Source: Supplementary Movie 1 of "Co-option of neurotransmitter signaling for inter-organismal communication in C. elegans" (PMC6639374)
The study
The authors examine how C. elegans senses osas#9, a pheromone that contains the neurotransmitter octopamine and is made by starved L1 larvae. They use behaviour tests, neuron ablation, mutants and calcium imaging to ask which neurons and receptors are involved.

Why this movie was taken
It is part of the calcium imaging of ASH, a pair of sensory neurons in the head. The text cites it for a wild-type animal expressing the calcium sensor GCaMP3 (brighter when calcium rises) in ASH. A young adult, starved for one hour, is held in a microfluidic olfactory chip with its nose in flowing solution. According to the methods, each recording lasts 30 s at ×40, with a 10 s pulse of stimulus (here 1 µM osas#9) between periods of solvent control. Fluorescence was measured in the cell body. Single panel in false colour, apparently dark blue for low signal and cyan to yellow for higher; an arrow labels ASH. The paper does not explain the broad faint band at lower left. No clock or scale bar is visible.

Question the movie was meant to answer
Does the GCaMP3 signal in ASH change during the recording, and if so when and how?

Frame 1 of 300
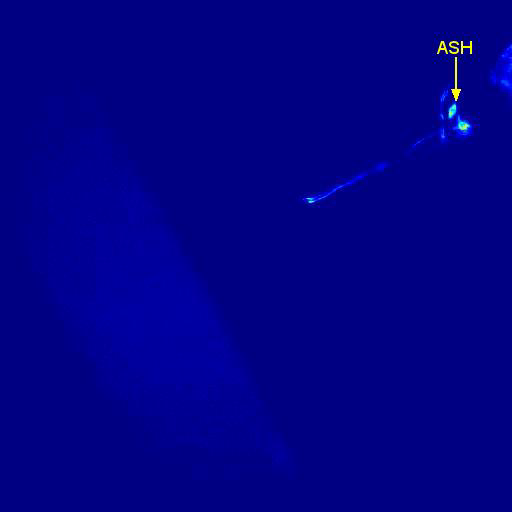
ASH is a paired head neuron that detects noxious chemicals, touch to the nose and high osmolarity. Each cell sends a dendrite to the nose tip, where its cilium is exposed to the outside through the amphid pore, and an axon into the nerve ring. In other work, many ASH chemical stimuli act through G-protein-coupled receptors and the TRPV channels OSM-9/OCR-2. Depolarisation then opens voltage-gated calcium channels, and glutamate release onto command interneurons drives backward escape. The experiment asks whether osas#9, a signal from starved larvae, raises calcium in this neuron.

GCaMP3 outlines that layout here: two bright cell bodies, a looping process beside them that is probably axon in the nerve ring, and a thin dendritic tract ending in a bright tip at the nose. The second body may be the contralateral ASH or another neuron expressing the sensor.

By the protocol, ASH should now be in solvent control. Its soma is moderately bright, which gives a starting reference but cannot by itself establish resting calcium, since brightness also depends on sensor expression. The faint band ahead of the nose is probably dye-marked fluid; if so, its movement could reveal when the stream switches.

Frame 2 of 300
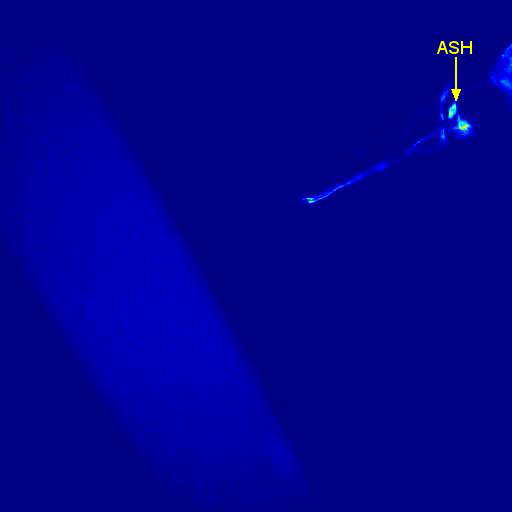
ASH shows no calcium response over this interval, about 0.1 s if the 300 frames span the 30 s recording. GCaMP3 in its cell body stays at about the same level, as does the neighbouring soma, so the neuron is probably still in its pre-stimulus state. This is too short a time to show that the baseline is stable, since somatic GCaMP3 signals usually take several tenths of a second or longer to develop.

The faint band ahead of the nose becomes brighter and more complete, but its near edge hardly moves and stays clear of the ciliated dendrite tip. The dim stretches of dendrite also look slightly more continuous, so part of the change may come from illumination or video encoding at the start of the movie. The band's brightening therefore does not show that osas#9 has arrived; a sideways shift toward or away from the nose would be better evidence of a stream switch.

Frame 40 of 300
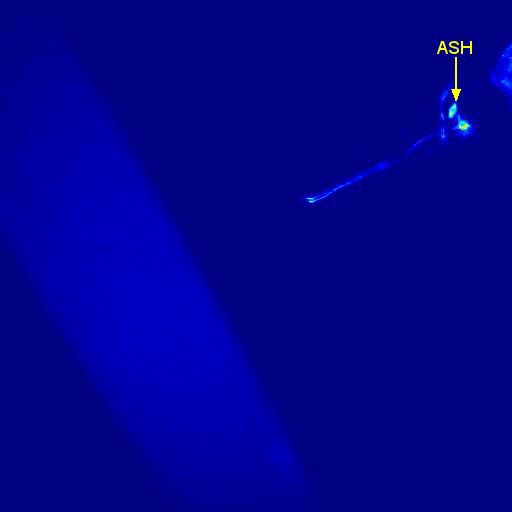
ASH is holding a nearly steady calcium baseline. Its cell body and the neighbouring soma keep about the same GCaMP3 level through roughly 4 s (if the movie spans 30 s), long enough for a strong somatic transient to have shown. The looping process brightens slightly for less than a second at about 3 s while the soma hardly changes; this could be a small spontaneous calcium fluctuation in nerve-ring axons, but it is close to noise. ASH is also mechanosensitive, so the flat soma suggests that constant flow past the nose and the imaging light are not driving strong calcium entry, although a response before recording began could be missed.

The band ahead of the nose keeps its position and brightness, so nothing indicates a stream switch. Its earlier brightening did not continue, which favours a start-of-movie artefact over arriving fluid. The dendritic ending consists of two closely spaced prongs, probably two sensory endings converging at the nose; this fits a left–right ASH pair but does not rule out another labelled neuron.

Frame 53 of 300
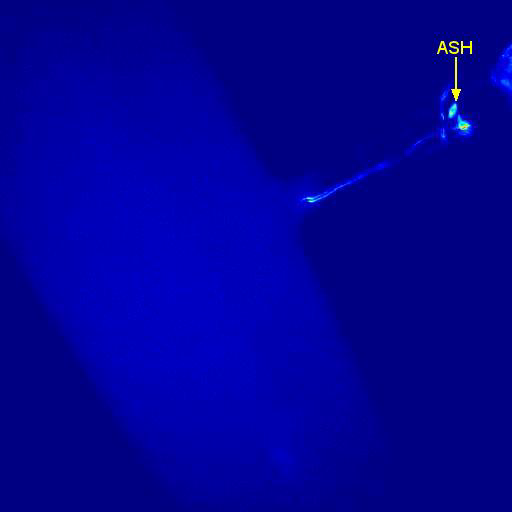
ASH has probably just met the osas#9 pulse, but its cell body has not yet visibly responded. Until just before this frame the band stayed well clear of the nose. Then, within about 0.2 s, it widened across the gap and wrapped around the dendritic ending. That sideways jump strongly supports the earlier guess that the band is dye-marked fluid. Its timing, about 5 s if the movie spans 30 s, would suit stimulus onset, although the paper does not say which stream carries dye.

The new fluid should now reach the ASH cilia through the amphid pores. GCaMP3 in the ASH soma and its neighbour remains near baseline, as expected so soon after contact: receptor signalling, depolarisation, calcium entry and sensor binding all take time. The slight brightening at the ending cannot be read as ciliary calcium because dye now overlaps it. The dendrite stays in place, so the switch did not visibly shift the head, but a flow-evoked touch response remains possible if calcium rises next.

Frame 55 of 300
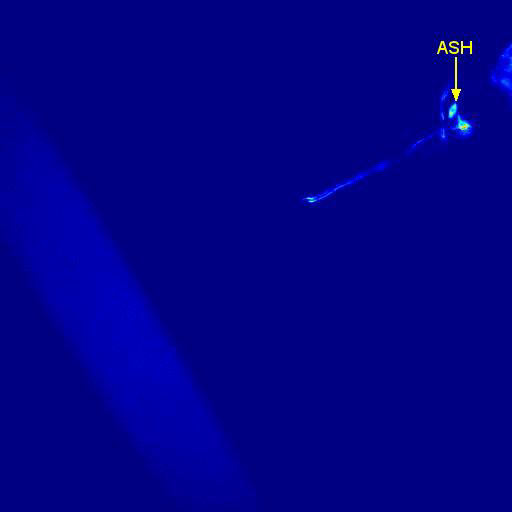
ASH still shows no calcium response, although the fluid at its nose has just changed again. GCaMP3 in its soma and in the neighbouring cell stays near baseline. Only about 0.2 s has passed (if the movie spans 30 s), so a slow somatic rise could still be coming.

The dyed fluid withdraws from the nose in about 0.1 s and then keeps retreating. This corrects the previous note: dye contact was too brief to be the 10 s pulse itself. More probably, dye marks a neighbouring stream that swung past the nose as the flows switched. ASH cilia would now be bathed in undyed fluid, which could be osas#9, but this movie cannot show its identity. A brief flow disturbance without a lasting switch is also possible.

The halo around the dendritic ending disappears with the dye, while the two prongs remain distinct, so the halo was not ciliary calcium. The nose holds still, and the passing flow has not yet produced a visible touch response.

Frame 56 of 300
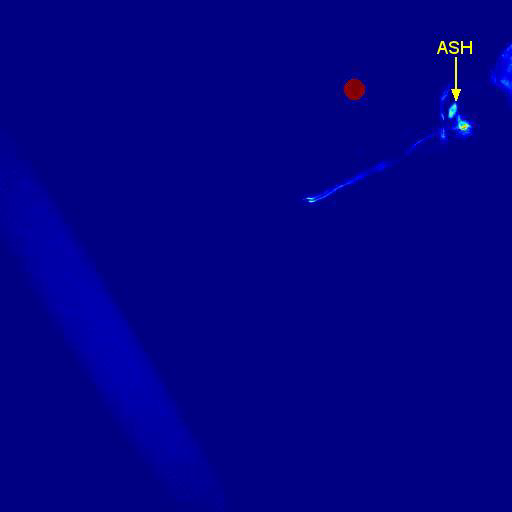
ASH has probably just entered the osas#9 pulse, but its calcium has not yet risen. A solid dot now appears beside the worm. It matches no anatomy and is most likely the authors' stimulus-on marker, placing onset at about 5.5 s if the movie spans 30 s. In the same 0.1 s, the dyed stream moves still farther from the nose and narrows, as if pushed aside by the incoming flow. This weakens the idea of a brief flow disturbance and favours a real switch, with undyed fluid, probably osas#9, now bathing the ASH cilia.

GCaMP3 in the ASH soma and its neighbour stays within the usual frame-to-frame variation, and the dendritic prongs look the same. That silence is uninformative so soon after onset, because receptor signalling and somatic calcium build-up need longer. A later rise that lasts while the marker is on would support a chemical response, although the flow change at onset remains a possible mechanical trigger.

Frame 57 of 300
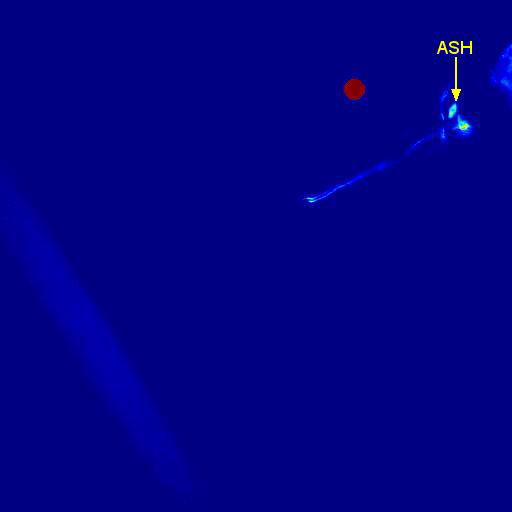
ASH still shows no calcium rise about 0.1 s after the stimulus marker appeared. GCaMP3 in its soma stays at the pre-switch level, and small differences in the neighbouring cell are no larger than earlier flicker. Even if osas#9 has already reached the cilia at the nose, it would first have to bind receptors and depolarise the cell, and calcium would then have to build up in the soma. The delay therefore says nothing yet about whether ASH detects it.

The fluid around the nose is still settling. The dyed stream moves farther away and narrows, with its worm-facing edge shifting more than its far edge, as expected if undyed flow on the worm's side is squeezing it outward. This strengthens the case for a sustained switch. The dendrite and its two prongs hold position, so the changing flow neither visibly displaces the nose nor, so far, evokes a visible touch response.

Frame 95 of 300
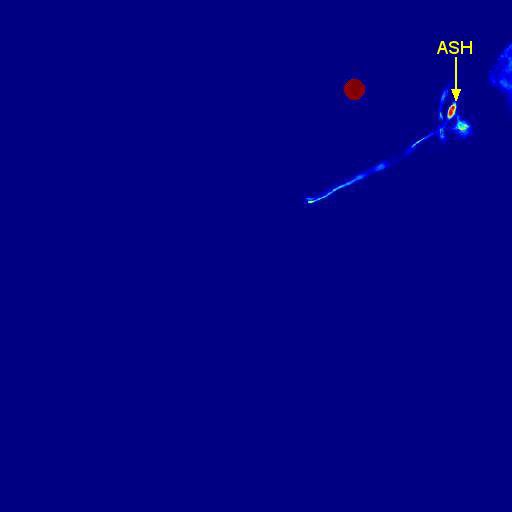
ASH is now responding: calcium climbs in its cell body while the stimulus marker stays on. Somatic GCaMP3 first leaves its baseline about 1.2 s after the marker (1.5 s after the dye sweep, if the movie spans 30 s), rises steeply for about 2 s, then slows on a shoulder in the upper part of the display range. Receptor signalling at the cilia probably depolarises ASH and opens L-type voltage-gated calcium channels, which in other work contribute to the ASH somatic signal (PMC9354622).

The dendrite brightens on the same schedule, and so does the looping process, by about half of its resting level. This makes the loop likely to include the ASH axon, so calcium is also rising toward its output synapses. The loop peaks about 3 s after the marker and then slips back while the soma does not, perhaps because axonal calcium entry inactivates or clearance is faster there.

The neighbouring soma does the opposite, dimming by about 12% over 3 s, and the second prong at the nose dims by about 40%. The two are therefore probably parts of one other cell. Brighter illumination cannot explain opposite changes. The dimming could be falling calcium in that cell or a slight focus change, since the tissue shifts by less than a pixel. If the sensor is driven by the common sra-6 promoter, ASI would also be labelled (PMC2996360).

The dyed stream leaves view before the rise begins. A climb that outlasts the flow change favours osas#9 over a brief touch response, but only a solvent-switch control could exclude mechanical activation.

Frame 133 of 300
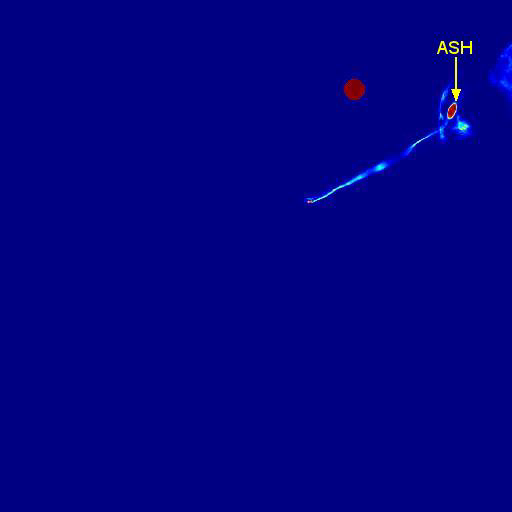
ASH keeps accumulating calcium while the stimulus marker stays on, with no lasting adaptation about 8 s after onset (if the movie spans 30 s). Its somatic GCaMP3 signal stays near the shoulder level for roughly the first second, then climbs again until almost the whole cell body sits at or very near the top of the display scale. Further somatic increases may now be hidden. The response therefore builds in two steps, which could reflect a second calcium source such as internal stores, or a stimulus concentration that is still rising at the cilia.

The dendrite, still mostly below that limit, follows the same two steps and brightens most clearly in the last 1–2 s, and the same prong at the nose strengthens. The looping process, after its dip, also rises again to about its first peak or beyond. Soma, dendrite and probable axon thus share the second climb, which suggests renewed or continued depolarisation of the whole cell rather than slow filling of the soma alone. The neighbouring soma stays level at its lower brightness, so brighter illumination is unlikely.

GCaMP3 decays within a fraction of a second to about a second in other cells (PMC4630588), so lingering sensor signal from a brief touch at the switch would not explain a renewed rise. Continuing osas#9 detection fits better, although sustained flow forces remain possible.

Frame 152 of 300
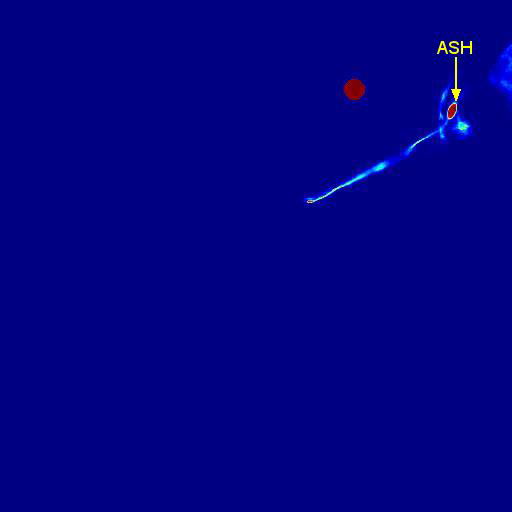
ASH stays strongly active to nearly the end of the pulse, with no visible adaptation about 9.6 s after the marker appeared (if the movie spans 30 s). GCaMP3 in its soma remains at or near the top of the display scale, so a plateau there cannot be told from a further rise. The dendrite, which has more range left, is more informative: it brightens for about another second and then levels off, while the bright spot at its sensory ending lengthens a little. Calcium entry has probably come close to balance with pumping and buffering, while drive from the cilia persists.

The looping process also holds its raised level, roughly 1.5 times its resting brightness. If it is ASH axon, calcium near the output synapses remains elevated, which could support continued transmitter release, although release itself is not reported here. The neighbouring soma stays level. The dyed stream has not returned and the head holds still, so no new flow disturbance explains the maintained signal. When the marker goes off, a prompt fall in GCaMP3 would suggest that ASH needs continuing stimulus.

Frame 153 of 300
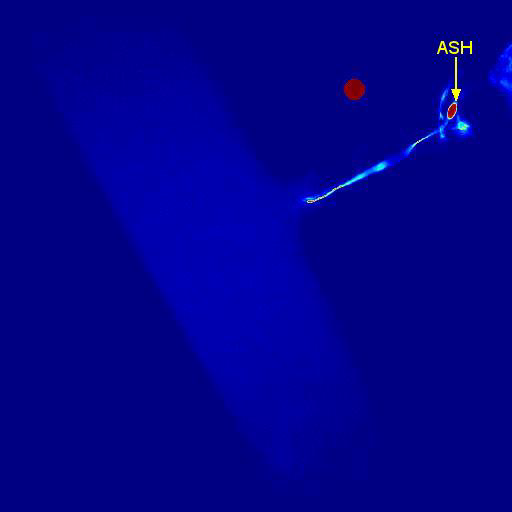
ASH is still strongly active as the fluid at its nose changes again, probably the start of the return to solvent. Within about 0.1 s the dyed stream, absent for most of the pulse, reappears broad and bulges to the dendritic ending. It last swept the nose 100 frames ago, a 10 s interval if the movie spans 30 s, which matches the protocol's pulse. The sweeps therefore probably mark the two flow switches, so onset was likely nearer frame 53 than the marker's appearance at frame 56. The marker is still on, perhaps with a similar lag.

GCaMP3 in the ASH soma remains at the display limit and the neighbour is unchanged. Any osas#9 at the cilia has had little time to wash away, and calcium clearance and sensor unbinding are slower than one frame. The dendrite looks slightly brighter, including beyond the dye's reach, but one frame cannot separate that from flicker, and near the nose dye adds to the signal.

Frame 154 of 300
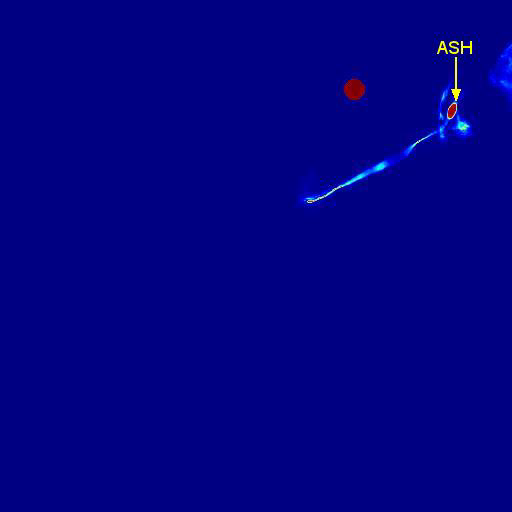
ASH remains strongly active through this flow disturbance. GCaMP3 in its soma stays at the display limit and the sensory ending keeps its bright signal, so no fall in calcium is visible. The dendrite's slight brightening in the previous frame does not build further, which favours flicker over a new calcium rise.

The fluid near the nose changes abruptly. The dyed stream that had just bulged to the dendritic ending is gone about 0.1 s later (if the movie spans 30 s), leaving only a faint haze beside the tip that could be residual dye or scattered light. Before the stimulus, dye ran steadily ahead of the nose, so its absence means that arrangement has not been restored. The previous note's return to solvent is therefore unconfirmed: this may be a valve transient during switching, and the marker is still on. Steady return of the dyed stream would be better evidence that osas#9 is being removed. The nose holds still, and the neighbouring soma is unchanged.

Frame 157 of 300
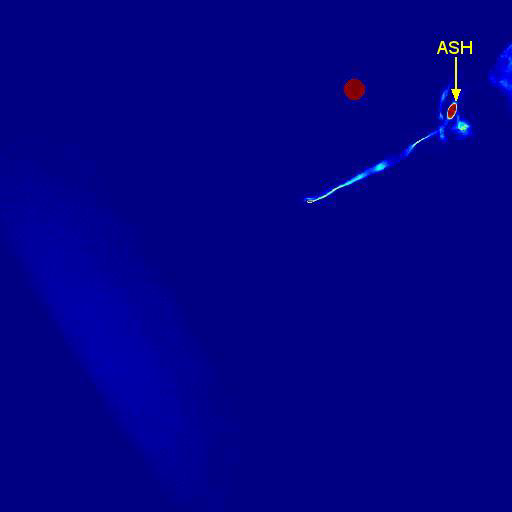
ASH is probably now losing its stimulus, and its probable axon gives the first hint of a fall in calcium. The upper part of the looping process dims over the last 0.3–0.4 s (if the movie spans 30 s) to below its earlier fluctuations, while the dendrite has barely changed. A thin process clears calcium quickly and its sensor is not at the display limit, so it can show the end of drive before the soma does, although three frames are not proof.

The fluid near the nose is reorganising. The haze beside the dendritic ending is gone by the next frame, then the dyed stream reappears ahead of the nose and widens toward the worm over about 0.2 s. This reverses the narrowing and retreat seen at onset and resembles the pre-stimulus layout, so the bulge at frame 153 was probably the start of the switch back to solvent after all. The marker is still on and may lag the fluid.

GCaMP3 in the ASH soma stays at or near the display limit, where a modest decline would be hidden. The sensory ending looks slightly dimmer, but fading dye haze could explain that. The neighbouring soma and head position are unchanged.

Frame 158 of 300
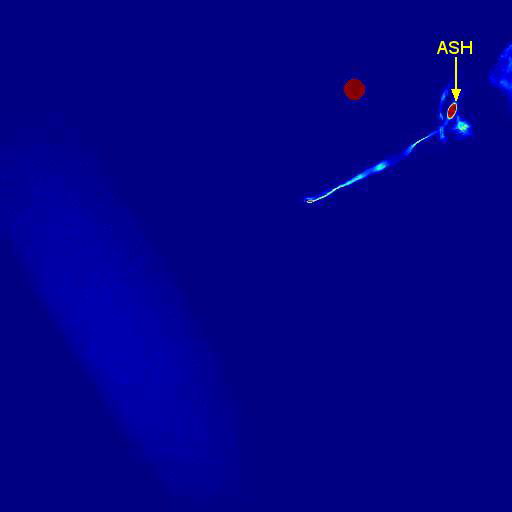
ASH shows no further clear fall in its soma or most of its dendrite over this 0.1 s step (if the movie spans 30 s), while the looping process continues to dim slightly. GCaMP3 in the soma stays at or near the display limit. The distal dendrite is a little fainter, too little to separate from flicker in one frame. The loop has now lost a large part of its pulse-evoked rise in about half a second, so drive to the probable axon seems to be ending.

The dyed stream fills in on its worm-facing side while its far edge moves little, becoming a more even band that still stays clear of the nose. This continues the return toward the pre-stimulus layout and favours a lasting switch to solvent over another valve transient. osas#9 is therefore probably washing away from the amphid opening, with the marker, still on, lagging. The soma should follow more slowly, because its larger volume takes longer to clear and its display limit hides the first part of a decline.

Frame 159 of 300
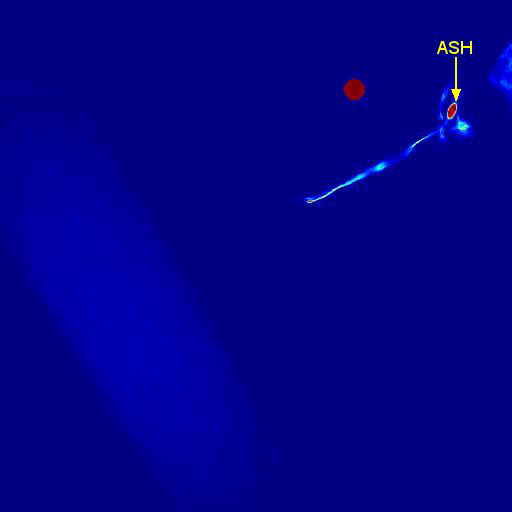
ASH calcium is beginning to fall outside the soma as the fluid ahead of its nose settles. The looping process has dimmed over about five frames, and the dendrite is now slightly but progressively fainter than at the second dye sweep. The order, probable axon first and dendrite next, fits the loss of depolarisation followed by faster clearance in thin processes. GCaMP3 in the soma stays at or near the display limit, where an early fall is hidden, and the sensory ending remains bright.

The dyed stream spreads a little farther toward the worm, its near edge becoming better defined while its far edge barely moves. It remains clear of the nose, so the pre-stimulus layout is still re-forming, which supports a lasting return to solvent and probable loss of osas#9 from the amphid opening.

The marker has now been on for about 10.3 s (if the movie spans 30 s) and trails the second dye sweep by more than the three frames seen at onset. It is therefore only an approximate guide to when ASH loses its stimulus.

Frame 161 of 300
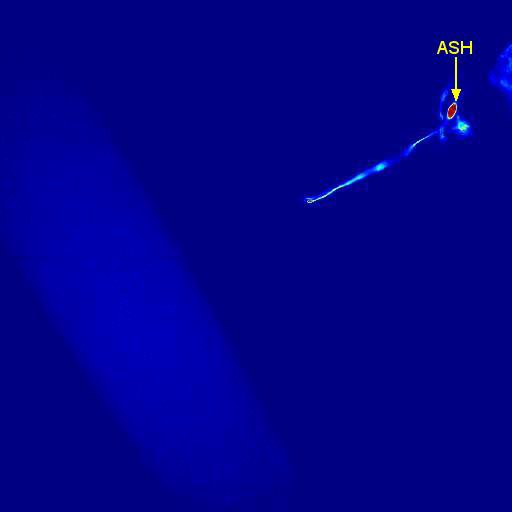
ASH is already losing calcium in its processes as the stimulus marker goes off. The looping process has lost roughly a third to a half of its pulse-evoked rise, and the dendrite about 15–20% of its rise, since the probable return to solvent 0.8 s earlier (if the movie spans 30 s). GCaMP3 in the soma core stays near the display limit and only its dimmer margin has begun to fade, so the display hides most of any early somatic decline. The neighbouring soma is unchanged, so this is not dimmer illumination.

The marker was on for about 10.5 s, close to the protocol's 10 s pulse, which supports reading it as the stimulus indicator. The dyed stream ahead of the nose keeps filling in with a sharper near edge and stays clear of the worm, as before the pulse.

The fall begins within half a second to a second of the flow change, so ASH probably needs continuing stimulus to stay fully active. Slow exit of osas#9 from the amphid pore, lasting receptor signalling, or slow calcium clearance could each explain why much of the signal remains.

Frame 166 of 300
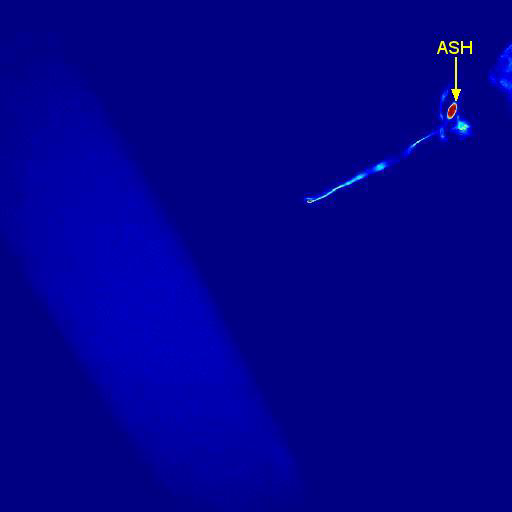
ASH calcium continues to fall about 1.3 s after the probable return to solvent and 0.5 s after the marker went off (if the movie spans 30 s). The looping process has lost about half or more of its pulse-evoked rise and the dendrite roughly 15–30%, the stretch nearer the soma most. GCaMP3 in the soma core is still near the display limit, but its margin is dimming, so the cell body is following. The neighbouring soma is level.

The probable axon falls nearly as fast as GCaMP3 itself can release calcium, so its calcium entry has probably stopped soon after the switch. The dendrite is slower: either calcium is cleared more slowly there, or some osas#9 or receptor signalling persists at the cilia and still lets calcium in at that end of the cell.

The dyed stream extends slightly more fully along its course and remains clear of the nose, so the solvent flow appears nearly settled. No new disturbance at the nose accompanies the decline.

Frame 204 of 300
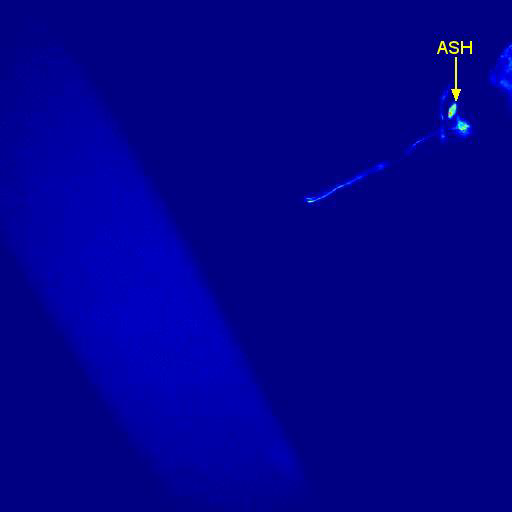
ASH completes most of its recovery: calcium falls along the cell now that osas#9 has probably washed away. The looping process leads, reaching half of its rise about 1 s after the probable return to solvent (if the movie spans 30 s). The dendrite reaches half at about 2.1–2.6 s. The soma leaves the display limit at about 2–2.5 s and is half recovered by about 2.7 s, although that limit made its decline look later. By 5 s the soma retains about a tenth of its visible rise and the dendrite is close to its pre-pulse level. The strengthened prong at the nose also fades.

Drive from the cilia has probably ended, voltage-gated calcium channels have closed, and pumps remove calcium faster than it enters. A thin axon has more membrane for its volume than a soma, which may explain why it clears first; faster closing of axonal channels is another possibility. The somatic fall takes seconds, slower than sensor unbinding alone, so calcium clearance or fading receptor signalling probably sets its pace.

The neighbouring soma stays level at its lower brightness, which argues against dimmer illumination. The loop settles below its pre-pulse level, perhaps because it also contains processes of the neighbour that dimmed earlier. The dyed stream is steady, so solvent flow alone does not sustain ASH activity.

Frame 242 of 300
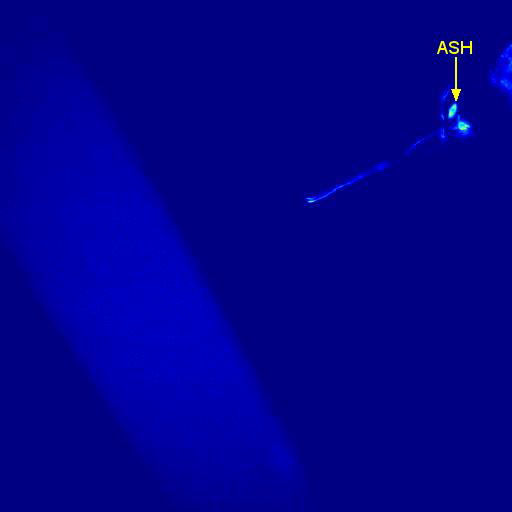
ASH continues its recovery, with calcium drifting down toward rest rather than being driven up again. The somatic GCaMP3 signal eases slowly through this interval, to about the level of the neighbouring soma by 9 s after the probable return to solvent (if the movie spans 30 s). The dendrite dims slightly and the two prongs at the nose stay nearly alike, so little drive from the cilia seems to remain. This slow tail probably reflects pumps and stores clearing the last excess calcium, since GCaMP3 unbinding alone should have finished.

In other work, ASH can show a second rise when some repellents are removed. None is visible here, although somatic saturation could have hidden a small early one.

The neighbouring soma, dyed stream and head position stay steady, so bleaching, flow or movement does not easily explain the decline. A reversible response tied to the pulse fits osas#9 detection, but does not show whether ASH senses it directly or through other neurons.

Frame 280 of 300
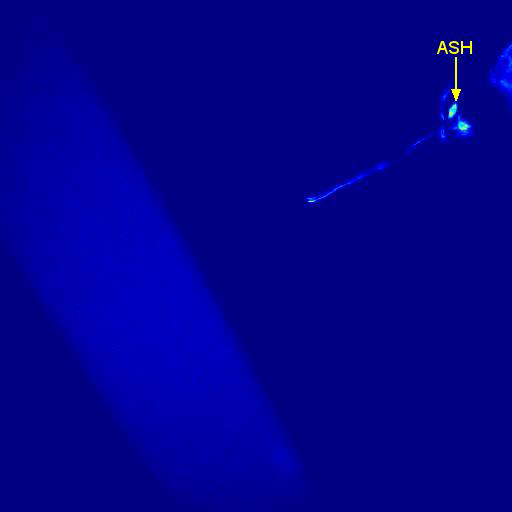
ASH has returned to about its pre-pulse resting level. From about 9 to 12 s after the probable return to solvent (if the movie spans 30 s), GCaMP3 in its soma is flat or drifts down very slightly, and the dendrite and two prongs at the nose hold steady. Calcium entry and removal are probably back in balance, with little drive left from the cilia.

In the last half second the soma lifts very slightly, by about 4% of its pulse response, and the dendrite and looping process lift with it while the neighbouring soma does not. This is probably a small spontaneous fluctuation in ASH. It comes 12 s after osas#9 was removed and with no visible change in the dyed stream, so it is unlikely to be an off response, though one event cannot decide.

The neighbour and its probable prong remain dimmer than before the pulse, so whatever lowered them has not reversed. One pulse cannot show whether the recovered ASH would respond as strongly again, or whether some desensitisation remains.

